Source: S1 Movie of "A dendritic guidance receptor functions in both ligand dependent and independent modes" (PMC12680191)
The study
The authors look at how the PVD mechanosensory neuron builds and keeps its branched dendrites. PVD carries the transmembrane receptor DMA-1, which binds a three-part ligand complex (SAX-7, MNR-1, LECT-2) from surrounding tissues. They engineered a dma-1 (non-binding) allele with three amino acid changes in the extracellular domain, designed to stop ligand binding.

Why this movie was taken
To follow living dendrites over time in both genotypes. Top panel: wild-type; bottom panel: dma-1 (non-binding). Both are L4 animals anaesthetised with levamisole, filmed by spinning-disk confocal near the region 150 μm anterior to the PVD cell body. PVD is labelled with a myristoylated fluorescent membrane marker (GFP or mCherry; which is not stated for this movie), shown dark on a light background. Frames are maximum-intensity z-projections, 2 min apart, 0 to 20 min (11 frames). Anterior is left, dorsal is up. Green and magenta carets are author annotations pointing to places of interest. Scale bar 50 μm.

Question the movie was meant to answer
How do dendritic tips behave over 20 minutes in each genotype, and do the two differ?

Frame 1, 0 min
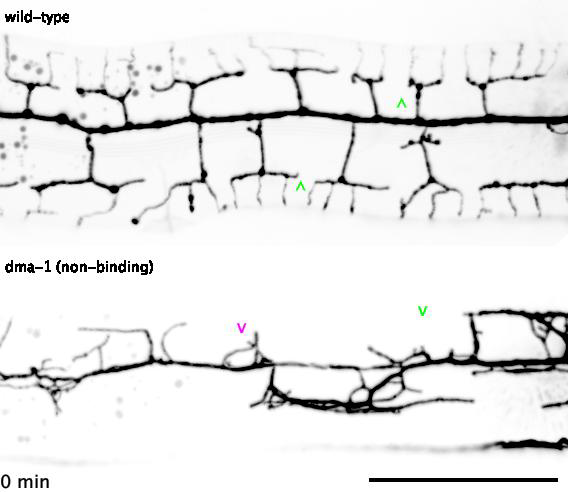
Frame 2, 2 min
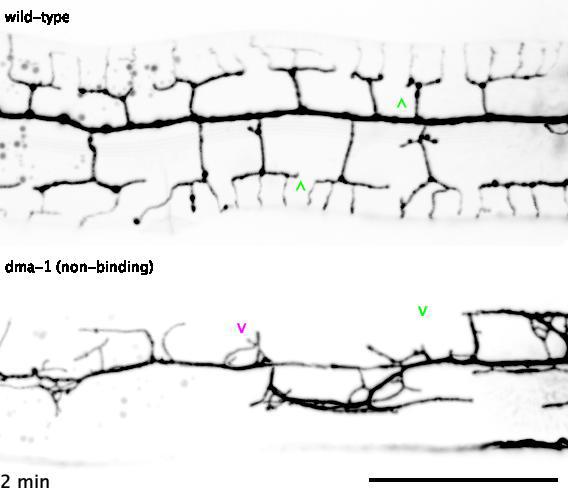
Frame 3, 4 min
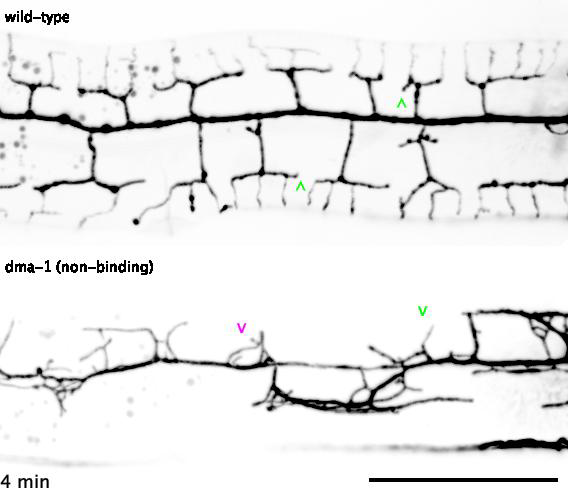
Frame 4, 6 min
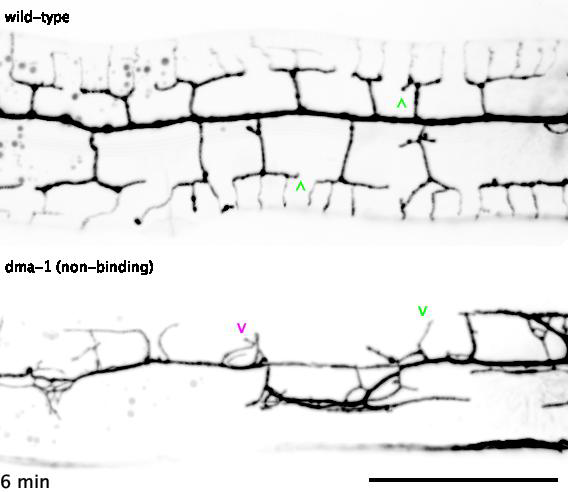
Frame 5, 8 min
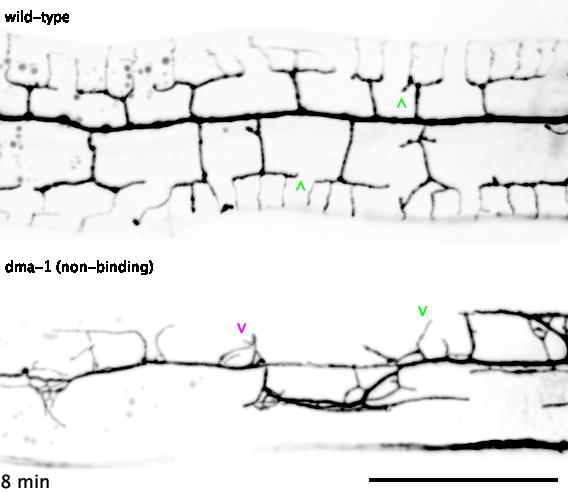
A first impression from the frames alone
Receptor predicted not to bind ligand goes with more, larger and bidirectional tip movement, not silence. In the non-binding neuron several separate sites grow by 2-6 µm while others retract or disappear. In the wild-type neuron the clearest changes are a short spur at the dorsal caret and small losses on one ventral secondary. Growth and retraction occur in the mutant at the same time in different tips, so control looks tip-local. One inference is that ligand binding damps tip dynamics as well as guiding them. The alternative is that the wild-type arbor is simply finished, with little free territory left.

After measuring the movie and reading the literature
Dendrites that cannot bind ligand keep moving
In one filmed animal of each kind, nerve branches whose guidance receptor cannot grip its target changed length more than normal branches (12 of 16 tips against 2 of 12), which is what the authors made this movie to show and already report.

The observation holds for the tips I could follow, and it is the result this movie was published to show.

First, what does not help it. The movie has one animal per genotype, and tracing was unblinded. Retraction taken alone did not separate the genotypes (8 of 16 mutant and 4 of 12 wild-type tips had any retraction step; p about 0.15). An automated count over whole panels also failed to separate them; its wild-type hits were mostly faint quaternaries and granules, so I count it as uninformative. A matched early wild type and a dma-1 null cannot be tested here.

PVD dendrites normally settle along tracts of ligand. If the receptor cannot bind it, a simple view predicts quiet, stunted branches. Instead, 12 of 16 mutant tips changed length by at least 2 µm in 20 minutes, against 2 of 12 interior wild-type tips. The difference remained when I kept only tips present at the start (10 of 14 vs 2 of 12), dropped the author-marked tips (8 of 12 vs 1 of 10), or required an initial length of 3 µm (6 of 10 vs 0 of 9). Adding 0.5 µm of tracing error raises the wild-type count to about 5 of 12, so the contrast is firmer than the exact counts. Eight mutant tips had net growth of at least 2 µm, three had net loss, and five did both. The caret tip grew about 10 µm, so the reader's 2-6 µm is low. Bleaching is an unlikely cause: three fading mutant tips kept nearly constant length.

What is seen is movement; the cause is not tested here. The best explanation, from printed work, is that ligand binding stabilises tips while unbound receptor still supports growth. In the companion paper, contact with SAX-7 reduces growth and retraction within one genotype, and dma-1 null serves as a third genotype, close to the controls the reader requested. The finished-arbor rival is weakened, not removed, by four free wild-type tertiary tips that barely moved.

The source says it directly: 'far greater growth and retraction', quantified in S2 Fig for 100 tips per genotype with p<0.0001 for both. The S2 image was not available; I read its legend. Figs 2, 3, 5, 6 and 7 were opened and none plots tip movement. The reviewer response repeats the claim.

One minor loose end is that mutant receptor is more abundant in dendrites. Nothing in the finding is left as new.

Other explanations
1. The wild-type arbor is finished and lacks free territory: about 10% as sole cause. For: late L4 wild type is reported stable. Against: four wild-type free tertiary tips (W3, W5, W6, W7) ranged only 0.4-1.3 µm, though limits set by self-avoidance are not excluded; authors say L4 wild type still grows; the SAX-7 contact test is within one genotype. Needed test, not possible here: earlier wild type, matched for completeness.
2. More receptor in mutant dendrites drives growth: about 10% as a contributor. For: mutant receptor is reported higher in dendrites. Against: kpc-1 mutants with enhanced surface DMA-1 have truncated growth. Needed test: matched receptor level; not possible here.
3. Drift, focus, bleaching or tip choice: under 5% for the large mutant events; small changes and the exact counts can be affected.
4. Animal-to-animal chance: this movie cannot exclude it (1 animal each); the authors' 5 animals each make it unlikely.

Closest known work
PMC12680191 (source; passages opened): same claim, same movie, quantified; nothing left as new. 
PMC13246438 (Nat Neurosci 2026; passages opened): nearest other paper. Same phenomenon at L4 in sax-7 null, lect-2 null and dma-1(ΔLRR), plus dma-1 null and a SAX-7 contact assay; it states the three-point-mutation allele gave similar results. Differs only in alleles and added controls. 
PMC11844549 (bioRxiv version 1; passages opened): same model; no time-lapse of this mutant in the passages read. 
PMC6605669 (search result, not opened): PVD retraction in Netrin-dependent self-avoidance, another mechanism.

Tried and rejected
Minimum-cost path tracing was set aside because paths ran into thick neighbours (long ventral tip jumped from 21 to 50 µm); overlay-checked polylines replaced it. An automated skeleton gain/loss count gave no clear genotype difference; mapping its hits showed mostly faint quaternaries and granules in wild type, so it neither supports nor refutes. Fixed image positions were not used because the mutant drifts about 3 µm. Wild-type quaternary tips were left out because focus change mimics growth.

